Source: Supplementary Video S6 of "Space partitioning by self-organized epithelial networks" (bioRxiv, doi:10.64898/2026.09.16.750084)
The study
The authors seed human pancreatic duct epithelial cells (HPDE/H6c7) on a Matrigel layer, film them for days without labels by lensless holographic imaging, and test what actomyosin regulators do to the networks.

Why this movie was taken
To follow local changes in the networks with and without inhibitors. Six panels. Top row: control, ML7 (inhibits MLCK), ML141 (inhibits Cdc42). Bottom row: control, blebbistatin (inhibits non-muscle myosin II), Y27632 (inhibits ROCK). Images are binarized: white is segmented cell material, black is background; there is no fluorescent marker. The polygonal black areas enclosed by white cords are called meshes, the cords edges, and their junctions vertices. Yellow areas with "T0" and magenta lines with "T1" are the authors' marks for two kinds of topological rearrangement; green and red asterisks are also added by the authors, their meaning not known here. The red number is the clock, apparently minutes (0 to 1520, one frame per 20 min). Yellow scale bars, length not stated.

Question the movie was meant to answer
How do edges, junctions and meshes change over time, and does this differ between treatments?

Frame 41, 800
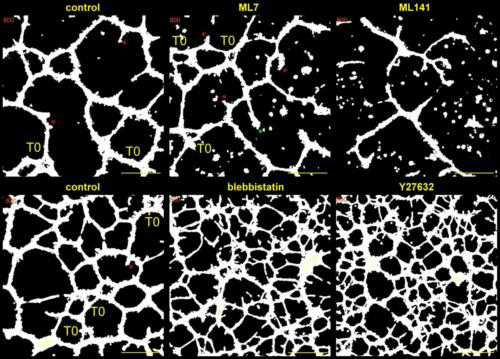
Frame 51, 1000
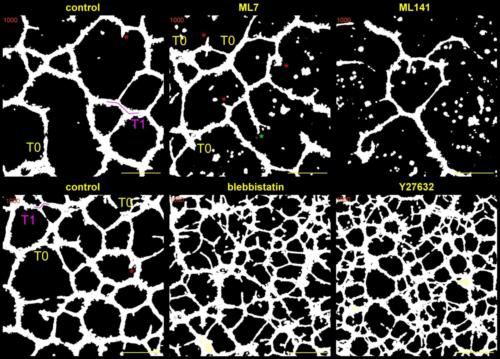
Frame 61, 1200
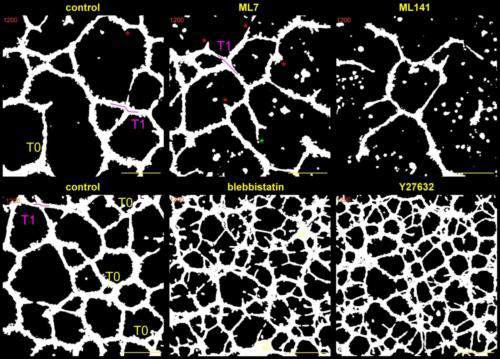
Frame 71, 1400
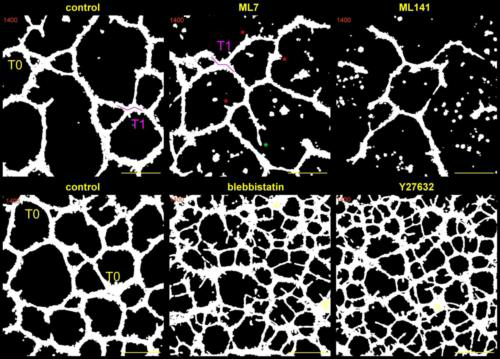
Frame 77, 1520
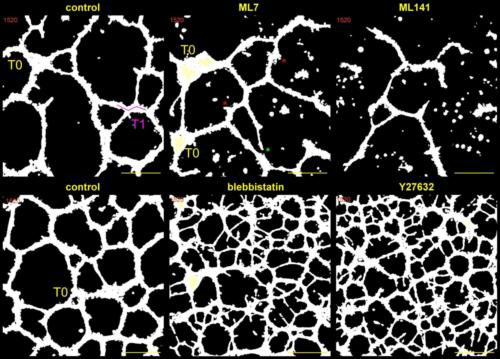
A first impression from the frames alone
The edge's foot keeps sliding while the edge above it is interrupted. Seen: the foot moves steadily along the main cord past the lower edge's attachment between about 980 and 1400. It keeps moving in roughly the same direction from about 1080 to 1200, when the edge above is beaded or has gaps, and after the edge heals. Established: a T1 is usually explained by unequal pull from edges on their vertices. Inference: if the gaps are real, the thin edge cannot be the main puller here. The foot may be carried by cells flowing or crawling along the main cord, or by that cord shortening on one side. This weakens the tension explanation given in the notes.

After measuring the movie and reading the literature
Cord junction keeps sliding past a fading bridge
In one event in a network of pancreatic duct cells, the base of a thin cell bridge kept sliding along a thicker cord while the bridge looked broken, but the available images cannot tell whether the bridge was truly cut or only too thin to see.

What cannot be settled comes first. Whether the thin strand was really severed during the T1 is unresolved, and the force that moves its foot is untested. This is one event; the other two T1s marked in the movie show no interrupted edge in the frames viewed (0 of 2).

The sliding itself is real. A thin strand joins a thick, zig-zag cord just left of the place where a lower strand leaves it. Between frames 50 and 71 its foot moves from x=117 to 134, passing the nearly still lower attachment at about frames 63-65. Drift is at most 0.3 px. Speed is the same within error before, during and after the interruption: 0.81±0.16, 0.75±0.11 and 1.00±0.16 px per 20 min. The first reader's description of the binarized movie holds.

Supplementary Video S2 contains the same field as unbinarized phase images, one per hour. Three fall in interrupted frames. At frame 55 the thread is plainly continuous, so that beading is a segmentation drop-out. At 58 and 61 a faint ridge stood above its flanks. I first took it for a residual thread, but a null from 170 free-tip samples gave equal or larger values in 72 and 67 of them. The strand had certainly dimmed, from 35 to about 16; whether it parted cannot be told.

An earlier gap, frames 37-48, is a useful comparison. With no strand detectable above that null at 40, 43 and 46, the foot still crept the same way at 0.37±0.06 px per frame. So the strand is unlikely to be the only driver. Speed was higher after bridging, which suggests a contribution, yet it did not fall at 57-61, which speaks against one.

Does this weaken the tension account? Only in its narrowest form, where the strand alone pulls. The paper's scheme (Fig 6G) sums all incident edges, and the shortening middle segment of the main cord is one of them. Foot-to-vertex distance fell from about 18 to 6 px (positions). An equal-tension sum gave the wrong sign during the gap with or without the strand (x -0.27 and -0.06), so a stronger middle segment, or crawling cells, must be assumed. No cell is resolved, so these cannot be separated.

The paper marks the T1 but, in the text and figures I read, does not analyse it. The nearest work opened, on ER networks, describes tension-driven junction sliding and T1s; mobile vertices are also known in axon zippers and fly epithelium. What is left as new is a possible single case of sliding with an interrupted edge.

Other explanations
(a) A thread below resolution persists at 57-61 and is a main puller: about 0.2. For: continuous phase thread at frame 55, 1 of 3 images; edge re-formed along the same line by 62-64; speed higher after bridging. Against: ridges at 58 and 61 are no larger than tip blur; foot also moved in the earlier gap.
(b) Cells crawl or flow along the cord, or the stub crawls: about 0.2. For: 14-31 um/h is in a crawling range (background knowledge); stub moves before contact; equal-tension sum has the wrong sign. Against: nothing in the cord was seen moving with the foot, but no cell is resolved and no flow test was completed, so this is untested.
(c) Drift, mask noise or annotation: under 0.05. Drift at most 0.3 px against about 17 px of travel.
(d) Mask drop-out of an unchanged strand: likely for frame 55; about 0.05 for 57-61, where phase also falls from 35 to about 16.

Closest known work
Nearest: PMC11494354 (opened; ER as an active liquid network): tension-driven junction sliding, T1s, ring closure, tubule spawning. Same: junctions sliding in a tensed network with empty meshes and new edges. Differs: membrane tubules, no interrupted edge. Left as new: only a possible single case of sliding with the edge interrupted in a multicellular cord network.
PMC5478281 (opened; axon zippering): mobile vertices set by tension and adhesion. Differs: axons, zippering.
PMC6037471 (opened; Drosophila vertex sliding): vertices move independently in T1s and the authors argue against a line-tension model. Differs: confluent epithelium, no broken edge.
PMC6834294 (abstract opening only): myosin contractility and Matrigel patterning. No T1 tracking seen there.

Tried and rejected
My first reading, that faint phase ridges at 58 and 61 showed a surviving thread, was rejected after the free-tip null; the side-flank comparison in a check was too lenient. That null is broad (p90 24.8, max 95.4), so it has little power for weak threads, but threads at frames 52, 55, 64 and 67 were plain in a check. First tracker mislabelled the foot before frame 64 (only gap lengths kept); first force script failed, redone in a check. Automatic scale-bar detection found nothing. Matches of S6 in S5, S7, S8 were weak (r at most about 0.41). No flow kymograph was completed. The literature searches found no T1 with an interrupted edge in the titles and openings returned; weak evidence of absence.

